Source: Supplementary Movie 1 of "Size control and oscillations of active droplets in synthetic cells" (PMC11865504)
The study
The authors build synthetic cells, water-in-oil droplets containing a peptide and the polyanion PSS. A carbodiimide fuel (DIC) in the surrounding oil crosses the interface and converts the peptide to a short-lived activated form, which makes coacervate droplets with PSS; it then hydrolyses back. The authors ask how such fuel-driven droplets behave in confinement. No living cells are involved.

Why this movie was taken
It follows the droplets through one whole synthetic cell (radius 24.5 µm; 10 mM peptide, 5 mM PSS, MES buffer; 250 mM DIC in the oil, 3.3 mM fuel inside). There is no gel, so fusion is not hindered. Samples were imaged 30 min or more after preparation. Droplets are stained with sulforhodamine B; the colour scale runs from dark blue (dim) to yellow (bright). Confocal Z-stacks are shown as two projections: left, side view (XZ, Z upwards); right, XY view. White outlines appear to mark the cell edge; the vertical stretch on the left is an imaging artefact. The clock runs from 00:00 to 19:24 min, about 9.7 s per frame. Scale bar 10 µm (XY).

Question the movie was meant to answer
How do the number, size and position of the droplets inside a continuously fuelled synthetic cell behave over time?

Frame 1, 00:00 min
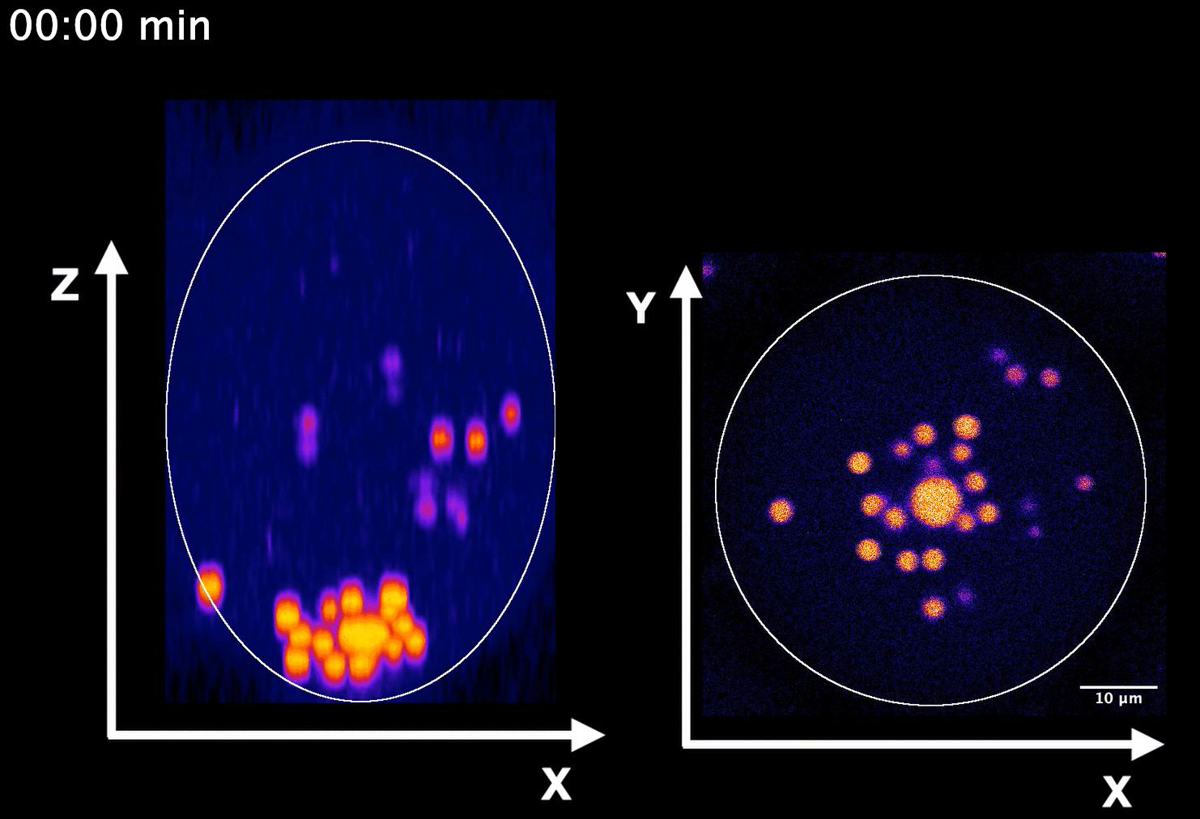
The synthetic cell is a water-in-oil droplet in which peptide and the polyanion PSS condense only while fuel keeps arriving. DIC crosses from the oil over the whole surface and activates the peptide, which then forms coacervate droplets with PSS; hydrolysis returns the peptide to its inactive form and removes droplet material. The droplets are therefore maintained by turnover, and the oil acts as a fuel reservoir. Without a gel, they can sink, meet and fuse, so the experiment asks how fusion, activation and deactivation together set their number, size and position.

The cell is already well supplied with condensed material, as expected at least 30 min after preparation. Sulforhodamine B marks one droplet about 6.5 µm across among a dozen or more of roughly 2–3 µm, gathered at the bottom. This suggests that the coacervate is denser than its surroundings and settles along the curved wall, where one droplet still sits off to the side; PSS coacervates in similar microdroplets also sank and fused at the bottom [PMC9400878]. The largest has probably grown by fusion, though no merger has been seen yet. Smaller, dimmer droplets hang at mid-height, some probably smeared by moving during the Z-scan. They may be younger droplets on their way down, but one time point cannot show that they are newly nucleated.

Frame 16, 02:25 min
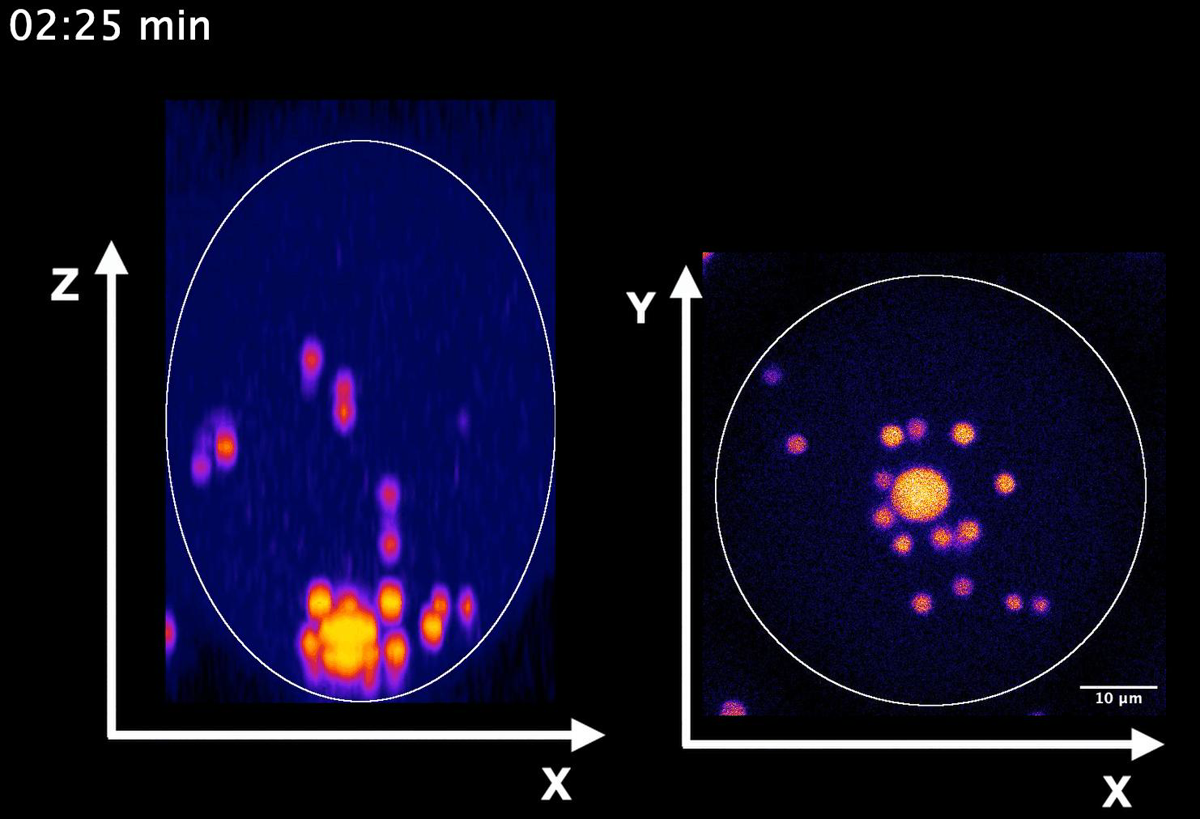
The synthetic cell now shows its cycle: small droplets appear high up, sink and feed the pool at the bottom. One cohort hangs in the upper cell at 00:38 and has sunk to the midplane by 01:17, leaving the upper third clear; ten to twenty seconds later several small, dim droplets hang there again. Fuel-activated peptide has therefore probably nucleated fresh coacervates with PSS, although droplets below the detection limit, or carried up by flow, could also become visible this way. This supports the earlier guess that the suspended droplets are young. They descend about a fifth of the cell's height in 20 s, brightening as they go, probably by taking up activated peptide or by fusing.

At the bottom, the largest droplet first shrinks from about 6.5 to 5.7 µm, losing roughly a third of its volume without dividing, which points to deactivation. It then regrows in one step. A neighbour reaches about 5 µm by 02:06, where two smaller droplets had sat, and presses against the largest at 02:15; at 02:25 both are replaced by a single droplet of about 7.1 µm, slightly elongated, with the volume the two would give together. Fusion is the clear cause, so growth comes in jumps that interrupt a steady loss.

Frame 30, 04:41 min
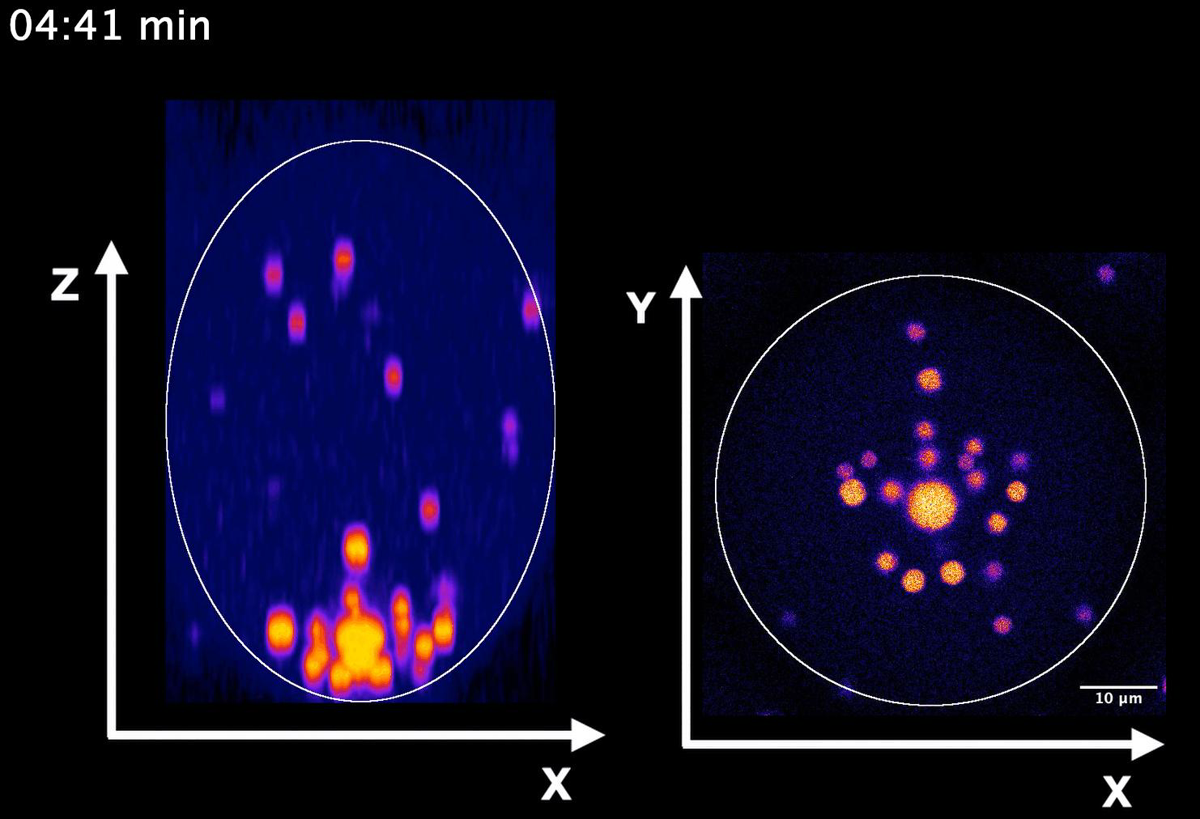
The synthetic cell now shows that its bottom droplet is not simply accumulating material. The largest droplet slips from about 7.1 to 6.4 µm by 03:04, regains 6.9 µm when a touching neighbour of nearly 4 µm merges into it by 03:14, and ends at about 6.3 µm, some 30% less volume than at the start. No fission is visible; deactivation probably removes peptide faster than fusion and uptake replace it.

The droplet count has meanwhile risen from about 16 to 22, as new droplets keep appearing high up. Two near the top at 03:14 sink about 12–16 µm in 38 s and brighten while well apart, so uptake of activated peptide, rather than fusion, probably feeds their growth. The upper third has emptied by 03:52, then holds several dim droplets again by 04:21, which strengthens the case for repeated nucleation, though upward flow remains possible.

Peptide released by deactivation probably diffuses away, is re-activated and condenses into these new droplets, a recycling that dye alone cannot trace.

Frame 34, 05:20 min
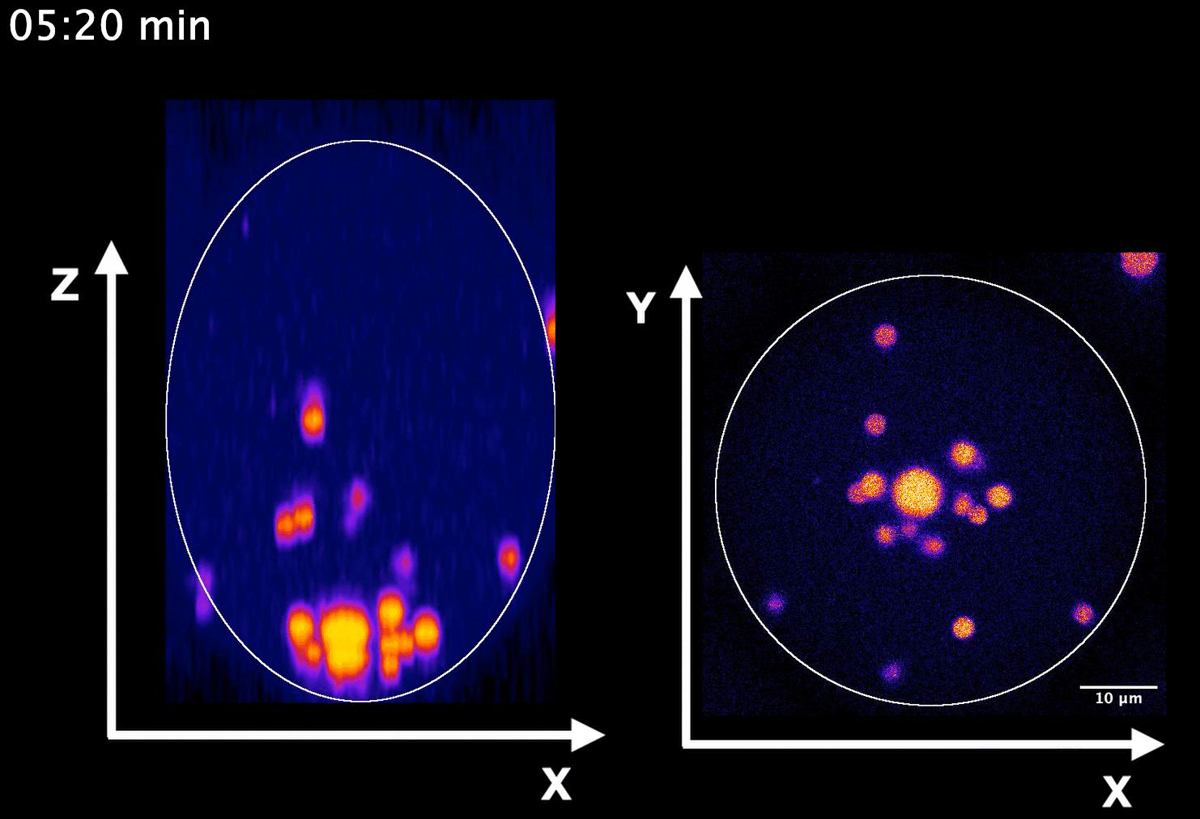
The synthetic cell now clears its suspended droplets faster than visible ones replace them, so its count falls from about 22 to 16. Droplets from the upper half keep sinking. One falls about 10 µm in the last 20 s and brightens, probably by taking up activated peptide. Behind it the upper third is nearly empty, holding one very faint speck, so nucleation seems to come in waves. Earlier droplets may have depleted activated peptide until fuel rebuilds it, but this is a guess.

At the bottom, fusion is now better supported. A descending droplet touches a smaller one above the largest at 04:51, and by 05:00 a single, larger droplet sits there, although the merging neck is not resolved. The ring of neighbours thins, yet the largest stays near 6.4 µm. If it absorbed some of them, deactivation must have removed a similar volume; others may have fused together or dissolved.

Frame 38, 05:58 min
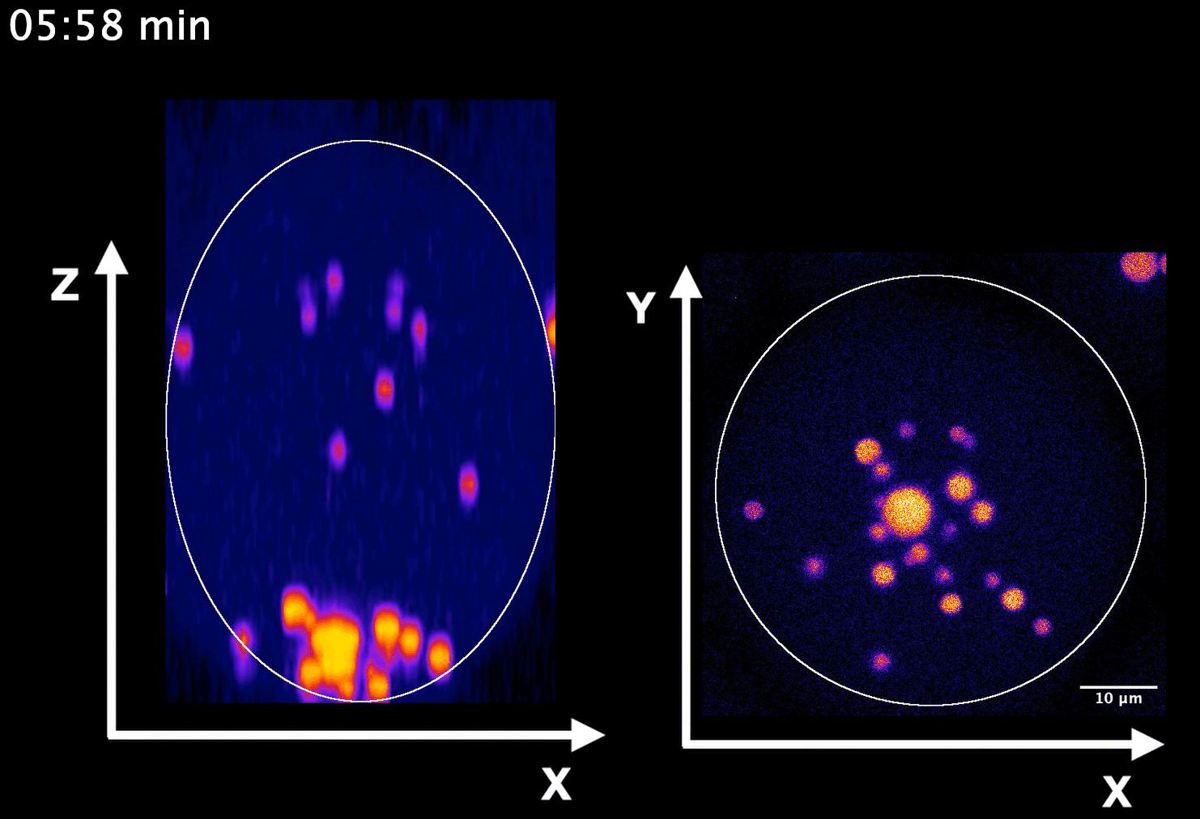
The synthetic cell starts another wave of droplet formation, raising its count from about 16 to 21 and reversing the clearance just noted. Faint specks appear from near the top down to mid-height almost together at 05:29, and by 05:58 about eight distinct droplets hang in the middle and upper part. Several show up at mid-height where little was visible before, so activated peptide and PSS probably nucleate through much of the interior, not only high up. One sinks about 7 µm in 20 s and brightens while apart from others, again favouring uptake over fusion.

The earlier wave meanwhile joins the pool. Its brightest droplet falls roughly 12 µm in 20 s, as expected if larger droplets settle faster. It also moves inward before it seems to reach the wall, so the earlier wall-sliding explanation is incomplete; internal flow may contribute.

The largest droplet meets a neighbour at 05:29 that is gone by 05:39, and it swells from about 6.2 to 6.7 µm, so fusion is likely. By 05:58 it is back near 6.3 µm, suggesting that deactivation removes most of that gain within 20 s.

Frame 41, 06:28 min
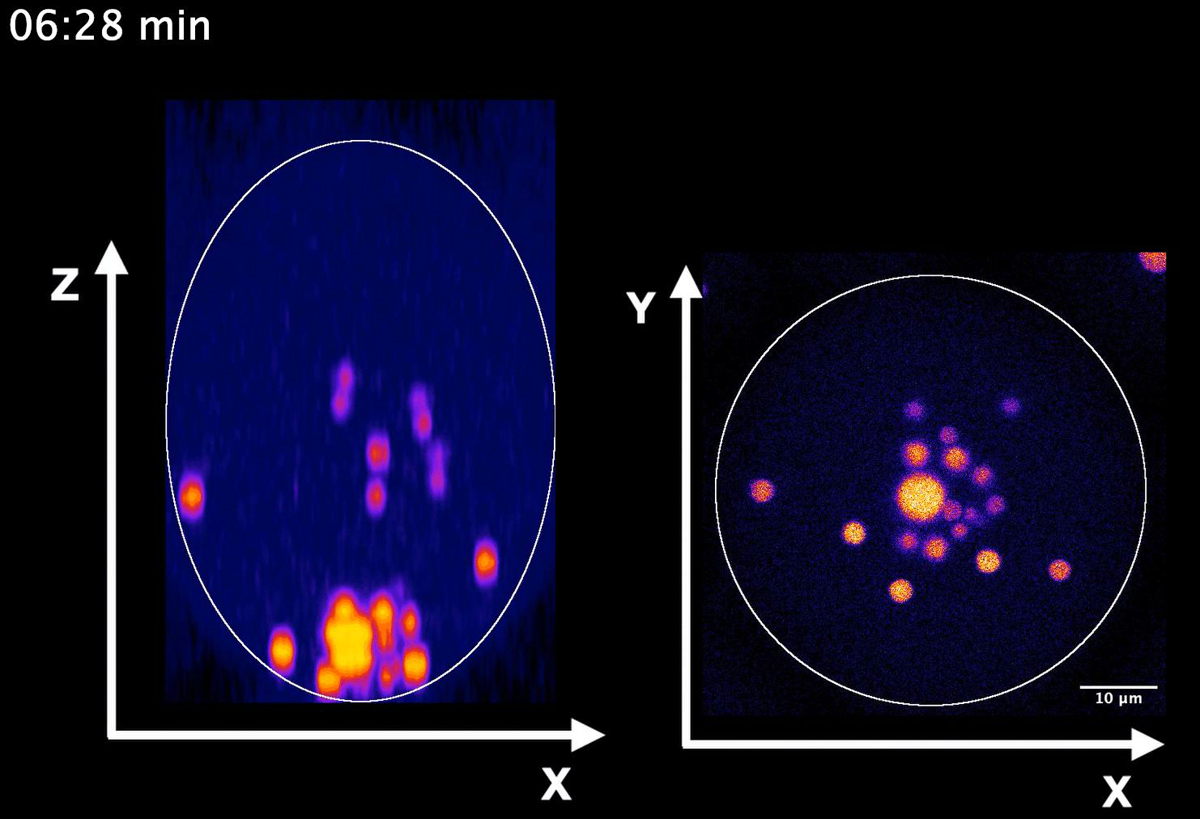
The synthetic cell is now draining the wave of droplets seen at 05:58. Coacervates that hung well above mid-height have sunk roughly 8–10 µm in 30 s, leaving the highest just above the midplane. Behind them, one faint speck near the top does not persist, so droplet formation lags again, consistent with the earlier idea of waves.

The droplets do not all descend alike. One close to the wall speeds up, falling about 13 µm and ending brighter. Growth by uptake of activated peptide would make it settle faster, though downward flow along the wall could contribute. Another, deeper in the interior, fades as it nears the pool; it may be dissolving through deactivation, or be smeared by moving during the Z-scan. Sinking droplets therefore do not always visibly brighten.

The count drops from about 21 to 18 through some mix of fusion, dissolution and overlap. The largest droplet slips slightly, from about 6.3 to 6.0 µm with no merger seen, so deactivation seems to outpace its uptake a little.

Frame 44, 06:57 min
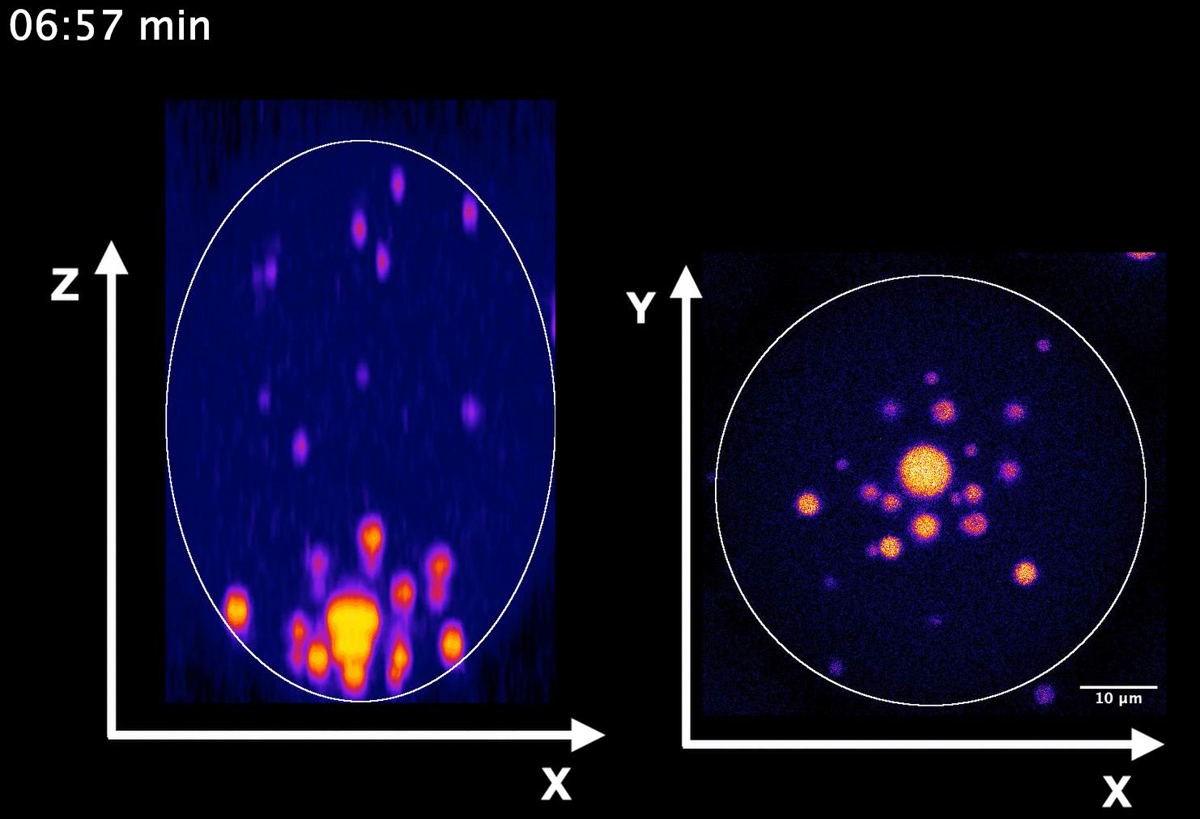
The synthetic cell launches another wave of droplet formation as the previous one joins the bottom pool. A faint speck near the top at 06:37 is followed by scattered specks down to mid-height at 06:47, and four distinct droplets occupy the upper quarter by 06:57. The upper cell had refilled in the same way from 02:35, 04:12 and 05:29, roughly 70–100 s apart, each time once the preceding cohort had sunk past mid-height. This hints at a rhythm in which activated peptide rebuilds after earlier droplets have consumed it or settled out.

The new droplets are small and initially slow. One probably sinks only about 3 µm in 20 s while brightening, whereas a larger one slides about 10 µm down the curved wall in 30 s, supporting size-dependent settling.

The largest droplet widens from about 5.9 to 6.6 µm, roughly a third or more extra volume, in the single step between 06:37 and 06:47. Two small neighbours close beside it vanish in the same step, so fusion probably contributes, perhaps with others hidden beneath, ending the recent slow decline. New droplets still lift the count from about 18 to 22.

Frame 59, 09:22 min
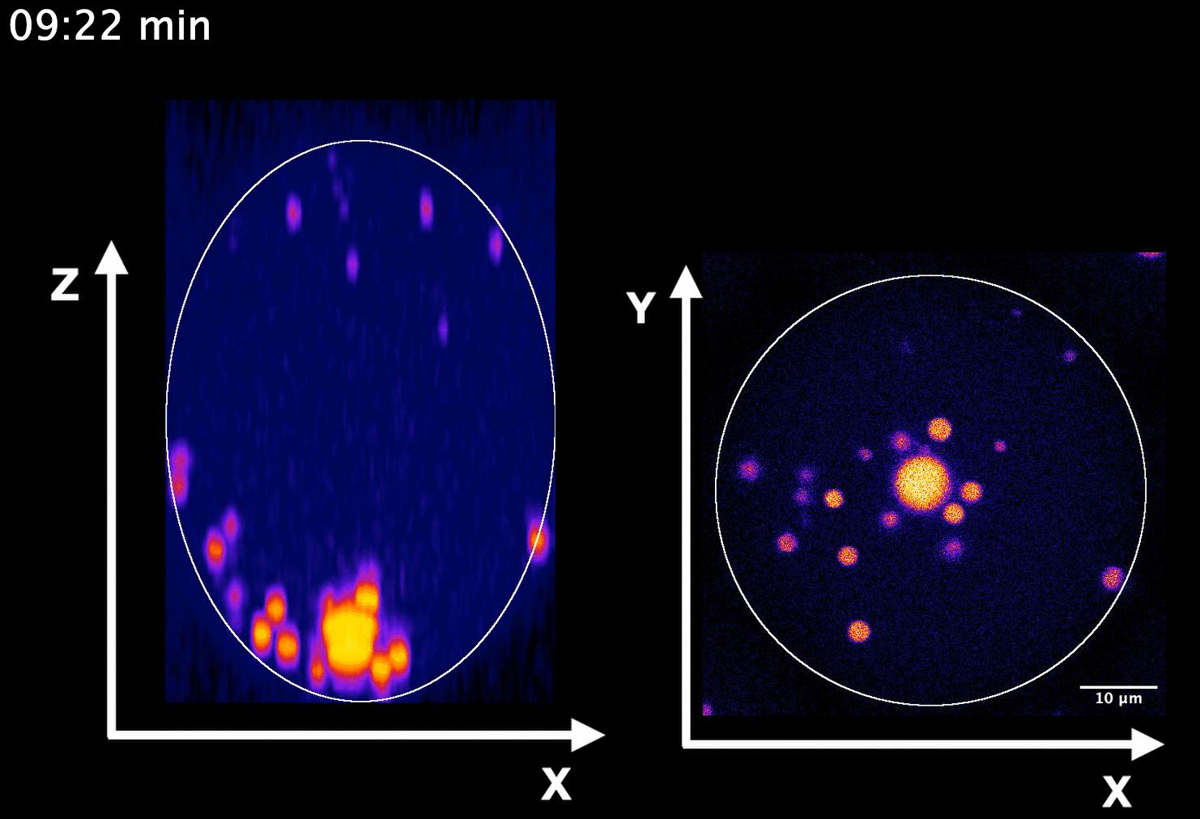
The synthetic cell now grows its largest droplet through a chain of fusions. Two neighbours beside it at 07:45 are replaced by one larger droplet of nearly 5 µm by 08:04, which still presses against it at 08:34 and is gone at 08:43. The largest had shrunk from about 6.6 to 5.3 µm, losing half its volume, but is then about 6.9 µm wide, close to the sum of both volumes. Deactivation therefore probably erodes the main droplet between mergers, which restore it in steps; no merging neck is resolved.

The wave of 06:57 swells to its fullest near 07:16, then sinks and leaves the upper third empty by 07:55. A sparse set of new droplets appears high up near 08:04 and, after the top empties again at 09:03, a fuller one from 09:12. These gaps of roughly 70–90 s match the earlier refills and strengthen the case for a rhythm, so the count stays near 20 despite fusion.

Earlier droplets fell through the interior, but the latest ones slide 7–9 µm down the walls in 19 s while the centre stays clear. Settling, perhaps aided by internal flow, thus uses both routes.

